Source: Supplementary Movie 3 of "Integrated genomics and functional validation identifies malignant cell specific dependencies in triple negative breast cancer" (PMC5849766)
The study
The authors look for genes on which triple negative breast cancer cells may depend, silence them by RNA interference in cultured cells, and examine one of them, the mitotic kinesin motor KIFC1 (HSET), in more detail.

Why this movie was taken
It is one of a set of live recordings of human MDA-MB-231 breast cancer cells in culture, used to follow single cells in time; another movie in the set shows cells with a non-targeting control shRNA. Here the cells carry a doxycycline-inducible shRNA against KIFC1 and were given doxycycline for 72 h before filming so that the shRNA was fully expressed. They express histone H2B tagged with mCherry, which marks DNA, shown in grey (brighter is more signal). Spindles, centrosomes and cell outlines are not labelled. Single panel, 20x objective. Images were taken every 4 min for 50 h in the full recordings; this file has 48 frames, with no printed clock or scale bar, so whether every time point is kept is not known.

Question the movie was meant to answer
What happens to the DNA of a KIFC1 shRNA cell as it goes through mitosis, and what becomes of the cell?

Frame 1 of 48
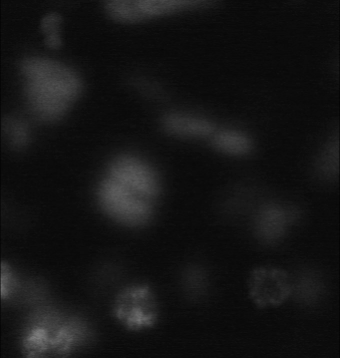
These are human breast cancer cells, and H2B-mCherry reports how their DNA is packed and shared out. Before mitosis a cell duplicates its chromosomes and compacts them. A spindle then captures their kinetochores, aligns them, and pulls the sister chromatids toward its poles, so pole number sets how many ways the DNA is divided. In other work roughly a quarter to a third of MDA-MB-231 cells carry extra centrosomes [PMC11850729, PMC12121739]. KIFC1, a minus-end-directed kinesin-14, crosslinks and slides microtubules and helps gather those centrosomes into two poles. With KIFC1 depleted by the shRNA, the expectation from other work is that poles stay scattered, giving multipolar spindles, delay and missegregation, and sometimes death; poles can also fragment in cells with only two centrosomes [PMC12121739]. Only the DNA is labelled here, so pole number must be inferred from chromosome arrangement.

The large central cell appears to be in interphase: its chromatin fills a broad, rounded nucleus almost evenly, with a darker groove running in from one side, probably a fold between lobes. It is slightly out of focus, so early prophase condensation could be missed. Most neighbours also have smooth, decondensed chromatin, but several smaller cells below hold clumped or speckled DNA, one as a beaded ring. Those could be condensing chromosomes or the compacted chromatin of dying cells; one frame cannot separate them.

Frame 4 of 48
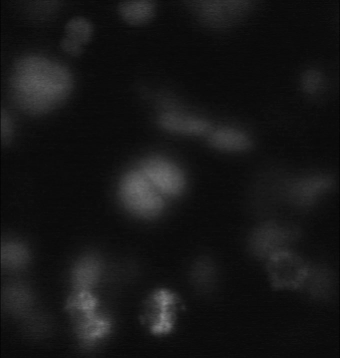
The clumped cell below the large central nucleus is in mitosis: its condensed chromosomes are being gathered into a plate, so dying chromatin is now an unlikely reading for it. By frame 2 its scattered clumps have drawn into a bar, which narrows further and persists. Congression like this requires microtubules to attach to kinetochores, with motors and microtubule growth and shrinkage moving chromosomes toward the plate. The bar's ends stay broad, and faint DNA lies on both sides, probably chromosomes not yet aligned. A roughly two-poled spindle would give this bar; the flared ends could reflect extra poles or just incomplete alignment. No anaphase has begun.

The cell to its left also holds clumped DNA, rearranged into an uneven, two-lobed mass without a clear plate, perhaps prometaphase, with a neighbour's smooth nucleus lying just above it. The beaded ring persists, its state still unresolved.

The central cell remains in interphase; its groove sharpens and now extends across the nucleus, as a fold or cleft between lobes would.

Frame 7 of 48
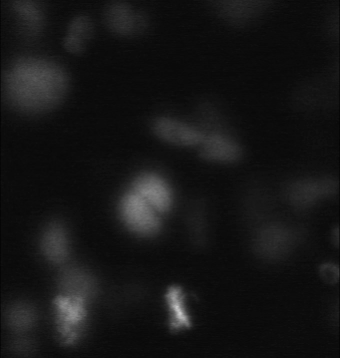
The mitotic cell below the central nucleus is still trying to align its chromosomes, and the plate is not compact until late in the interval. Its bar breaks up into a ragged cluster with DNA on both sides, then regathers as a tight, bright, tilted plate. Spindle rotation or tilting could contribute, but the loose chromosomes suggest attachments are still being corrected. The compact plate favours a mainly two-poled pull, perhaps after extra poles came together, though poles are unseen. A faint piece of DNA lies beside the plate, and no anaphase has begun.

In the cell to its left, the chromatin stays condensed without a plate. Its two clumped lobes lie apart in frame 5 and then read as one elongated mass, while smooth nuclei of neighbours that overlapped it slide away. A spindle struggling to line up its chromosomes would keep them in such a state.

The beaded ring shrinks and moves away, staying dim and hollow; probably dying chromatin, although an end-on rosette remains possible. The central cell is still in interphase; its groove deepens to a notch, suggesting two lobes or two touching nuclei.

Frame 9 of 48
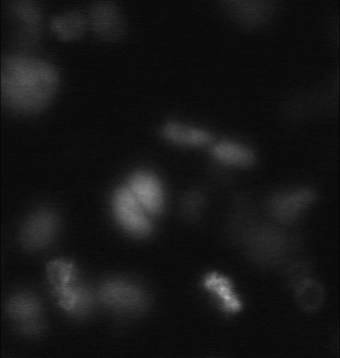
The mitotic cell below the central nucleus is still held before anaphase, and its compact plate did not last. Its chromosomes spread into a broad, ragged, notched cluster, then regather as a thicker, uneven bar at a steeper tilt. The whole chromosome set stays together, so this is not segregation. A spindle rolling in a rounded cell could show its plate obliquely and then edge-on; alternatively, poles that shift or split could be pulling the plate out of shape, as expected with KIFC1 depleted. DNA alone cannot decide. The spindle checkpoint is probably still holding the cell.

The condensed cell to its left keeps clumped chromatin in a longer, two-lobed mass without a plate, while the smooth nucleus beside it moves away as a separate neighbour. A second cell in the same field is therefore also failing to align its chromosomes.

The central cell's groove now nearly crosses the chromatin, favouring two close-packed nuclei or deep lobes, perhaps from an earlier faulty division. The hollow ring drifts quickly and stays dim, more like loose dead-cell debris than a rosette.

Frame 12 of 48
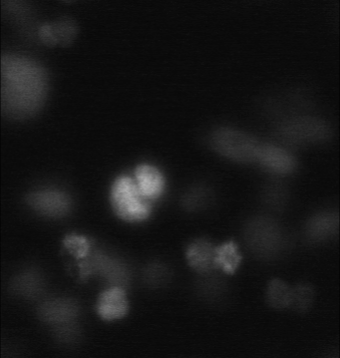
The mitotic cell below the central nucleus has probably entered anaphase, since its chromosomes now lie in two neighbouring masses. They first tightened into the brightest, narrowest plate so far, then appeared as a broad, squarish mass, which could be that plate turned face-on, chromosomes scattering again, or sisters starting to part. If this is segregation, the spindle checkpoint has been satisfied and separase has cut cohesin. Two masses fit a mainly two-poled division, but one is dimmer and smoother and the other rosette-like. They may be differently tilted or focused, unequal, or a nucleus from elsewhere may have moved alongside, so a faithful division cannot be claimed yet.

The central nucleus keeps its cleft, which now outlines a small round lobe and a larger bean-shaped one. Chromatin seemed to bridge them midway through, favouring a deeply lobed nucleus over two separate ones. It looks smaller and brighter, but its total H2B signal rises too, which compaction alone would not do, so the nucleus is mostly coming into focus and its chromatin is still smooth. The condensed cell to the lower left still shows no plate.

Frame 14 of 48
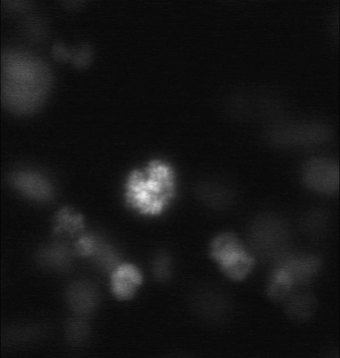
The large central cell is now entering mitosis. Its chromatin has changed from smooth to coarsely granular with bright knots, first within the two lobes and then across the whole nucleus, while its total H2B signal barely changes, so this is real compaction and not just sharper focus. In prophase, Cdk1–cyclin B activates condensin, which folds the duplicated DNA into compact chromosomes. The cleft has shrunk to a notch and the lobes now form one rounded mass, probably because the lamina is loosening or the cell is rounding up. Envelope breakdown cannot be confirmed without a marker, and no plate has formed.

In the smaller mitotic cell, the two chromosome masses slide over each other and form one oval that is brightest in the middle, where they overlap. Two sister sets in a rolling, rounded cell would look like this, so segregation remains likely. Their smoother texture suggests decondensation after mitosis, though failed separation or a neighbour's nucleus cannot yet be excluded.

The clumped cell to the lower left grows fainter and more ragged, still without a plate; defocus could contribute.

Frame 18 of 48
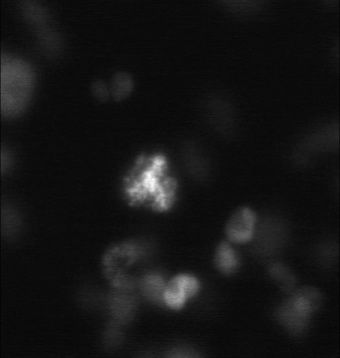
The large central cell has entered prometaphase, and its chromosomes are being pulled into a three-armed figure instead of a single plate. The rounded chromatin of prophase became angular within one frame, so the envelope has probably broken down and let microtubules reach the kinetochores. Arms and indentations then sharpen into a roughly Y-shaped mass with loose chromosomes at its edges. Three poles would produce this, with chromosomes lining up between each pair, as expected if extra centrosomes stay unclustered without KIFC1. A still-unaligned two-poled spindle seen obliquely remains possible, but the persistence of the shape favours multipolarity. No anaphase is visible.

The smaller dividing cell's two masses cross over each other, brightening where they overlap, then separate into two smooth, touching nuclei. That confirms a two-way segregation and argues against failed separation. One looks smaller, so unequal sharing is possible, though tilt could mimic it.

The faint clumped cell becomes a hollow, ragged ring, either a rosette or dying chromatin.

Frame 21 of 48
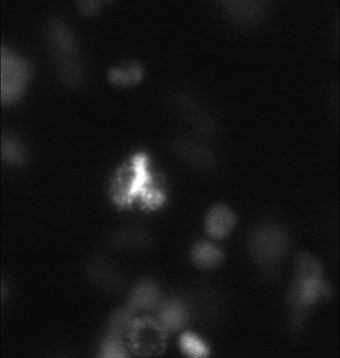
The large central cell remains in mitosis, with its three-armed chromosome figure persisting and one arm tightening. Across the interval that arm becomes a narrow, intensely bright bar, while the two lower arms stay broad and grainy with an indentation between them. Their shared junction and persistence strengthen the reading of three poles, with chromosomes gathering between pole pairs, as expected if centrosomes stay unclustered without KIFC1. The uneven arms could mean that one plate is seen edge-on and the others tilted, or that one pole pair holds more chromosomes. Fainter DNA flanks the bar, so alignment is probably incomplete and the spindle checkpoint still active. No arm has split, so anaphase has not begun.

The two smooth nuclei that I read as daughters of the smaller cell remain separate. The smaller one looks broader from frame 19, so tilt probably explains part of the size difference and my hint of unequal sharing weakens.

A hollow, speckled ring reappears farther from the central cell; if it is the same one, it is loosely attached, and its state remains unresolved.

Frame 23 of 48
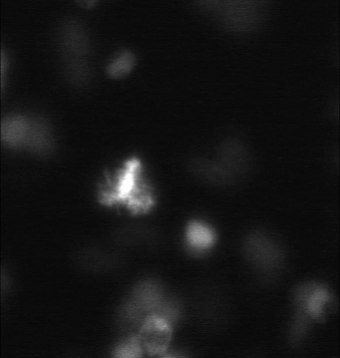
The large central cell is still held in a three-way metaphase-like state, and its spindle has not resolved into two poles. The three arms first stand out most clearly as a Y with a common junction. One arm then stays tight and bright while the other two become shaggy, with thin strands projecting from their edges. These strands are probably arms of chromosomes that are poorly aligned or being pulled between poles. The earliest loosening of sister chromatids is also possible, but no arm has split into parallel masses, so I would not call anaphase. Continued checkpoint signalling from unattached kinetochores would explain the wait, though nothing here reports it.

The smaller cell's presumed daughters slide over each other until they look like one brighter nucleus with a faint rim; this is overlap rather than fusion, and suggests the cells are rounded and loosely attached.

The hollow ring now appears smoother, with a bright cap. That fits marginated chromatin in a dying cell, but an overlapping nucleus could mimic it.

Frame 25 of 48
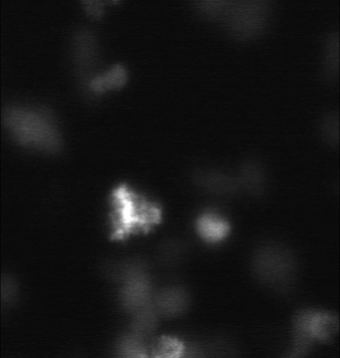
The large central cell is still held before anaphase with a three-armed chromosome figure, but the geometry of its arms is changing. The Y first becomes crisp again, with one compact arm and two shaggy ones meeting at a junction. The compact arm then loosens and comes nearly into line with one neighbour, making a long, uneven plate with the third arm projecting from its side. A three-poled spindle rolling in a rounded cell could show this. Alternatively, one pole may be shifting, changing the angles between the plates, as unclustered centrosomes could do without KIFC1. The fine strands are less evident and no arm has split, so the early sister separation I considered is less likely than continued adjustment of attachments.

The smaller cell's presumed daughters still look like one smooth, rounded nucleus, so overlap is now harder to tell from a single nucleus. The hollow ring is coarsely speckled again, which weakens the smooth, marginated chromatin reading without settling whether it is dying.

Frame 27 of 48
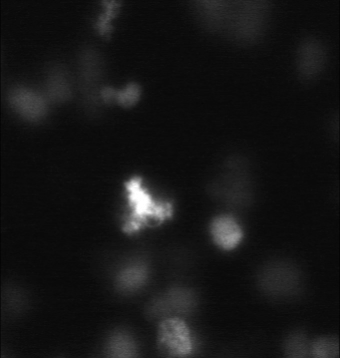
The large central cell is still held before anaphase, and its chromosomes have returned to a clear three-armed figure, so the nearly straight plate of the last interval was not a lasting conversion to two poles. One arm becomes tight and very bright, then thickens, while the other two stay dimmer and grainy; all three keep their common junction. Persistent three-way pulling, with the spindle turning in the rounded cell, explains this best. A small dark hole appears between the two dimmer arms, and by frame 27 a thin strand of DNA curves around it. Chromosomes may be bowing around a pole or a vesicle that excludes them, but neither is labelled. No arm has split into separating sister masses.

The hollow, speckled body below shows ragged projections, then a fuller, coarsely granular oval. If it is the same object, condensed mitotic chromosomes now look likelier than dying chromatin.

The smaller cell's presumed daughters still read as one rounded nucleus, with a brighter edge that could be overlap.

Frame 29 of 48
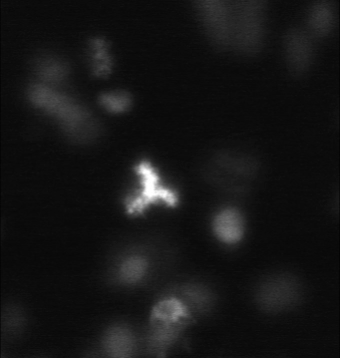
The large central cell is still in its three-way metaphase, now with its chromosomes more tightly aligned than at any recent point. The arm that held the small hole starts out broad and grainy, with its curved strand still present in frame 28. By frame 29 the strand and hole are gone, and the arm is a compact bar. The three arms now meet as a clean, nearly symmetric Y. Chromosomes that bowed out have probably been drawn back onto the plate as attachments improved, although a spindle turning its plates edge-on would also sharpen them. Either way, three persistent poles remain the best reading. The third arm is still grainy, so some kinetochores may remain unattached and keep the checkpoint active; no arm has split.

The speckled body below opens into a ring again, with ragged projections, so its fuller look was not a lasting change, and rosette versus dying chromatin stays open. The smaller cell's presumed daughters still look like one smooth nucleus.

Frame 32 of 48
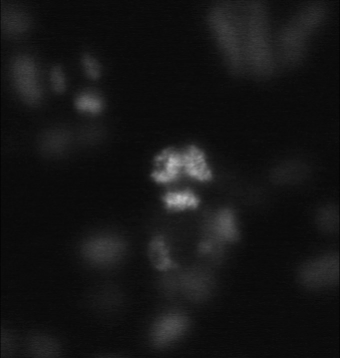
The large central cell has entered anaphase, dividing its chromosomes three ways. The Y stays intact through frame 30, its third arm tightening, then gives way within one frame to a ragged mass about twice as broad with a dark centre, as sisters part, and by frame 32 to three masses: one compact and clearly apart, two still touching. Separase has evidently cut cohesin, about 16 frames after the chromosomes became angular; the control shRNA cell filmed for comparison needed only about 6 or 7. The checkpoint may have been satisfied, since three poles can attach every kinetochore, or bypassed after a long delay, as reported for other multipolar divisions [PMC2289843]. In a tripolar spindle each arm's sisters part toward the two poles flanking it, so each pole collects from two arms. This strongly supports three poles, as expected without KIFC1. The touching pair could be overlapping or joined by lagging chromatin.

Farther off, a smaller cell splits its plate into two parallel bars, so two-way anaphase still occurs in this culture, perhaps in cells without extra centrosomes. The speckled cell below breaks up: its DNA becomes a small ring and detached lumps. Either a disordered anaphase or mitotic death would do this.

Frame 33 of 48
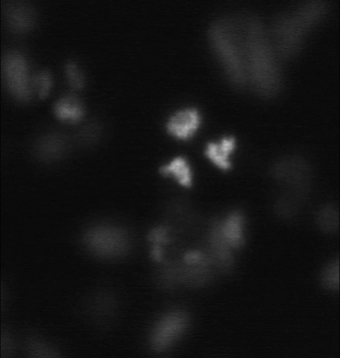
The large central cell has carried its three-way anaphase through, and its chromosomes now form three distinct masses spread almost evenly around an empty centre. The pair that touched at frame 32 has come apart with no bridge visible between any of the masses, so overlap or a brief connection is likelier than a persistent tangle, though thin strands could go undetected. One mass is a clear V with its point toward the centre and its notch facing outward, and another is a similar but lopsided wedge. Chromatids drawn from two arms of the Y toward the pole between them would take this shape, which strengthens the tripolar reading. The third is an oval with a dimmer middle, possibly the same arrangement seen end-on. Their shares of the H2B signal are similar, about 36, 29 and 35%, so the total DNA is split without a gross imbalance; which chromosomes each received is unknown, and in other tripolar divisions they are shared almost at random [PMC2289843]. A faint lobe on the wedge may be a poorly gathered chromosome or a tilted part of the mass. Chromatin is still compact, and cytokinesis cannot be judged without cell outlines.

The distant cell's two parallel bars have moved together without separating further. The speckled cell's remains lie in several lumps.

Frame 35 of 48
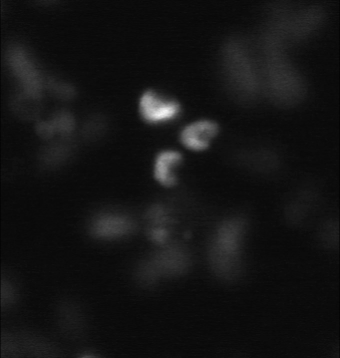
The large central cell is moving from anaphase into telophase, packaging its three chromosome shares as separate nuclei. The ragged, lumpy masses become smooth-edged crescents by frame 35, as expected when Cdk1 activity has fallen, chromosomes are packing together and membrane is re-forming around them, though no envelope marker shows this. The hollows probably mark where each pole and its microtubules sat, with chromatin curved around them. The oval mass has turned into a clear cup, supporting my guess that it was the same shape seen from another angle. The wedge's faint lobe is no longer separate, so a stranded chromosome is less likely.

The three masses do not spread apart evenly: two move farther from each other while the third lies between them, and at least one hollow swings away from its outward direction. The daughter compartments may be rotating or reshaping, perhaps during furrowing, but one, two or three cells remain possible. The distant cell's anaphase can no longer be followed because its DNA blurs with its neighbours.

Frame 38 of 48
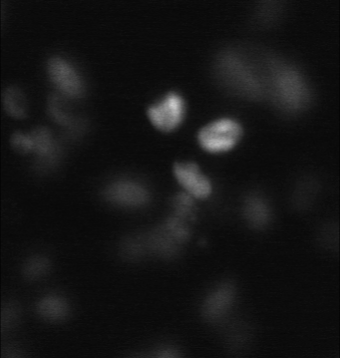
The former tripolar cell is now rebuilding three separate interphase-type nuclei, with no sign that the shares rejoin. The crescents fill out into fuller, smoother bodies. One cup closes around a narrow slit, the lowest crescent becomes a plain oval, and the third keeps a shallow notch. Chromatin decondensing while a re-formed envelope imports protein and swells would do this, and the remaining slit and notch are probably folds left where chromatin curved around each pole, though some closure could be tilt.

The nuclei also turn and move modestly apart, in somewhat different directions, with no visible DNA bridge. Daughter cells pulling apart would do this, but so would nuclei pushed by microtubules inside one shared cytoplasm, so the spreading says nothing yet about cytokinesis. The faint DNA below the lowest nucleus is probably the lumps and small round body left when the speckled cell broke up, not a trailing bridge. No daughter shows the fragmentation of apoptosis so far, but uneven chromosome sets could still harm them later.

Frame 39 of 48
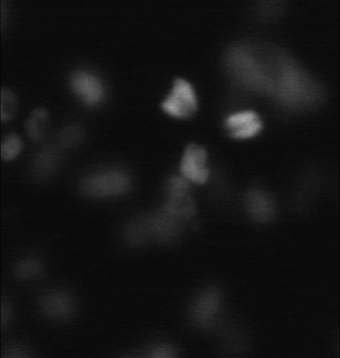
The three daughter nuclei remain separate and keep repositioning, and the daughter of the tightest former cup now moves away from both of its sisters. The other two end slightly closer together, so this is not a uniform spreading. Separate daughter cells beginning to reattach and move on their own would explain it, but microtubules can also shift nuclei within one shared cytoplasm, so the outcome of cytokinesis stays open.

The outlying nucleus loses its slit but looks smaller and squarer, with an indented side, so this frame does not show further swelling; it has probably turned. The lowest nucleus swings upright and shows a shallow dent, so the plain oval I described was partly a matter of viewing angle. The third nucleus keeps its notch. Chromatin stays smooth and unfragmented, with no bridge between sisters. The faint DNA below the lowest nucleus shifts roughly with it and still touches it; it is probably the remains of the broken-up cell, pressed against this one.

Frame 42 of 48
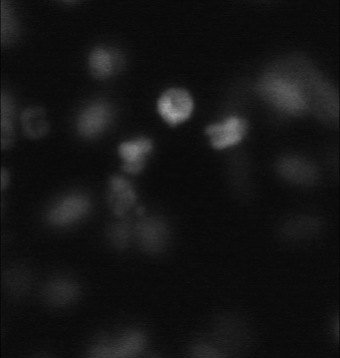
The three daughter nuclei remain separate but now differ more in shape, and the top one has lost its notch. Its wedge fills out and becomes round with a paler interior, as expected if a newly enclosed nucleus swells and decondenses. The paler region could be a re-forming nucleolus, or the old pole-facing hollow seen face-on.

The lowest nucleus moves well away from the former outlier and becomes wedge-shaped, with a dimmer lobe beneath; that lobe may be its own folded chromatin or overlapping DNA. The former outlier stays squarish and indented, and drifts back toward the top nucleus, so its earlier departure was not sustained. These independent movements do not show that furrows have closed, because nuclei can also be carried through a shared cytoplasm.

The faint DNA below the lowest nucleus travels with it, yet a dark gap opens between them in frame 41. This argues against a chromatin bridge and fits loosely attached remains of the broken-up cell. No daughter has visibly fragmented.

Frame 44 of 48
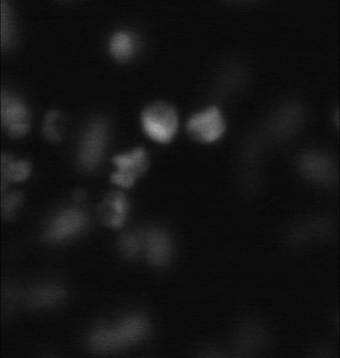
The three daughters continue returning to interphase and are now drawing closer together without merging. The top nucleus becomes taller and smoothly egg-shaped, and the former outlier fills in its indentation to become a rounded wedge, both consistent with re-formed nuclei swelling as chromatin decondenses. The top nucleus's pale centre gives way to a bright lower side and dim upper side, so a tilted cup with thicker chromatin on one side now seems likelier than a re-forming nucleolus.

The lowest nucleus stays irregular; its once-dim lobe is now about as bright as the rest and continuous with it, favouring a lobed nucleus over overlapping DNA.

All three pairs end closer than at frame 42. At this stage after anaphase the control shRNA cell's two daughters were moving apart, so the opposite movement here raises the chance that these nuclei share one cell. Newly divided cells can also crowd together, but in other tripolar divisions cytokinesis often fails and leaves one polyploid cell [PMC13325660]; cell outlines would be needed to decide. No daughter shows apoptotic fragmentation.

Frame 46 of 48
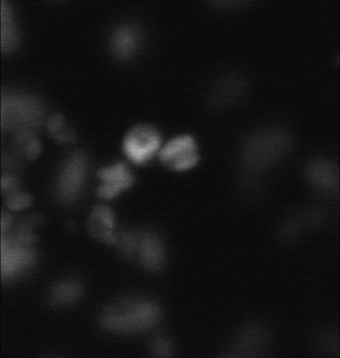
The three daughter nuclei keep gathering into a tighter group but stay distinct, so the tripolar division has so far left three separate DNA packages. The top nucleus and the former outlier close their gap by frame 45 and then nearly touch, with a thin dark seam still between them, while the lowest nucleus also moves nearer both. So little space between the upper pair leans towards a regressed furrow and shared cytoplasm, but off-centre nuclei in two abutting cells could look the same. The group also shifts together with some neighbours, so part of this movement is probably loosely attached cells moving as a cluster.

The top nucleus becomes rounder, and its bright lower side now curves around a dim pit, supporting the tilted-cup reading. The former outlier shows internal bands, probably folds, and the lowest remains lobed as its chromatin dims slightly, through decondensation or focus. None shows apoptotic fragmentation.

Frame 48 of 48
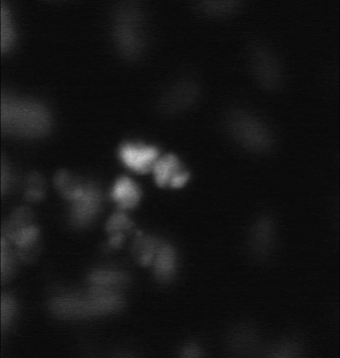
The three daughter nuclei end the recording as distinct bodies gathered closer than at any point since they re-formed, the arrangement expected of several nuclei in one cell. All three pairs have drawn steadily together since frame 42, to about half or two thirds of their spacing, whereas the control cell's two daughters moved far apart at the same stage. The film's legend describes failed cytokinesis and a multinucleated cell, and this gathering fits, although DNA alone cannot prove that the cytoplasm is shared.

The former outlier's internal bands open into a cleft that marks off a small lobe, so deep lobing or a closely attached micronucleus is possible, perhaps from chromosomes that packed unevenly. In the last frame the top nucleus loses its pit and becomes a compact, bright wedge, and the lowest loses its lobes and becomes rounder and brighter, opening a gap at its edge while its centre stays near its sisters. Cups and lobed nuclei turning edge-on would do this; early compaction in a dying cell is possible, but none has scattered into apoptotic fragments.

Overall, this cell held a three-armed metaphase, divided its DNA three ways and rebuilt three nuclei. That fits centrosomes left unclustered without KIFC1, but the poles are not shown and the nuclei's later fate is not filmed.

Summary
Mitosis compacts duplicated chromosomes, aligns them between spindle poles and pulls sisters apart, so pole number sets how many DNA packages form. KIFC1 normally helps gather extra centrosomes into two poles. Times assume every 4-min image was kept, which is unknown. The large central cell began in interphase with a cleft nucleus and condensed its chromatin at frames 13–14 (48–52 min). The chromatin turned angular at frame 15 (56 min), probably at envelope breakdown, and by frame 18 (68 min) formed a three-armed figure that persisted, tilting and tightening, through frame 30 (116 min). This probably reflects three pole pairs, with the spindle checkpoint delaying anaphase. Sisters were parting at frame 31 (120 min), about 16 frames after breakdown against 6 or 7 in the control shRNA cell, and three masses were clearly apart by frame 33 (128 min). Each held roughly a third of the H2B signal. They became smooth crescents by frame 35 (136 min) and fuller nuclei by frame 38 (148 min), spread until about frames 39–42, then gathered into a tight group by frame 48 (188 min).

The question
The DNA of this KIFC1 shRNA cell lined up in a Y, split three ways and was repackaged as three nuclei. The movie answers the DNA part clearly: frames 29–30 show the Y, frames 31–33 the separation and frame 38 the separate nuclei. The authors' legend gives the fate as failed cytokinesis and a multinucleated cell. The DNA fits this, since the three nuclei draw together from frame 42 to frame 48 while the control's two daughters move apart, but without outlines it does not prove it. None scattered into the bright apoptotic fragments seen at the end of the companion film of another KIFC1 shRNA cell, though the recording ends too soon to judge survival. Three poles are inferred from the chromosomes. One cell beside one control cell cannot show that losing KIFC1 was the cause.

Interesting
First, the mother nucleus was large and deeply cleft before mitosis (frames 9–12), and in mitosis held two to three times the H2B signal of the smaller dividing cell. An earlier failed division might have left it with doubled DNA and extra centrosomes. Confidence is low, since reporter expression and focus differ between cells. Following lineages while imaging a centrosome marker and measuring DNA content would test this. Pole fragmentation is an alternative: after knockdown of this motor, MDA-MB-231 cells with only two centrosomes also form extra poles [PMC12121739].

Second, the daughter nuclei spread apart, then gathered until two abutted (frames 42–48). Furrow regression, as the legend implies, could leave them in shared cytoplasm, but crowded separate cells would look similar. Confidence is moderate. A membrane marker, or photoactivating a cytoplasmic dye in one daughter, would decide.

Third, cells in the same culture behaved differently. Two smaller ones divided two ways, one showing parallel bars at frames 31–32, while a speckled cell, if it is the same one throughout, stayed condensed without a lasting plate for most of the film and broke into a ring and lumps at frames 30–33. Tripolarity may require extra centrosomes as well as low KIFC1, although knockdown may also vary between cells. Two-way division is fairly certain; its explanation is a guess. Counting centrosomes and KIFC1 in individual filmed cells, with shRNA-resistant KIFC1 as rescue, would separate these.

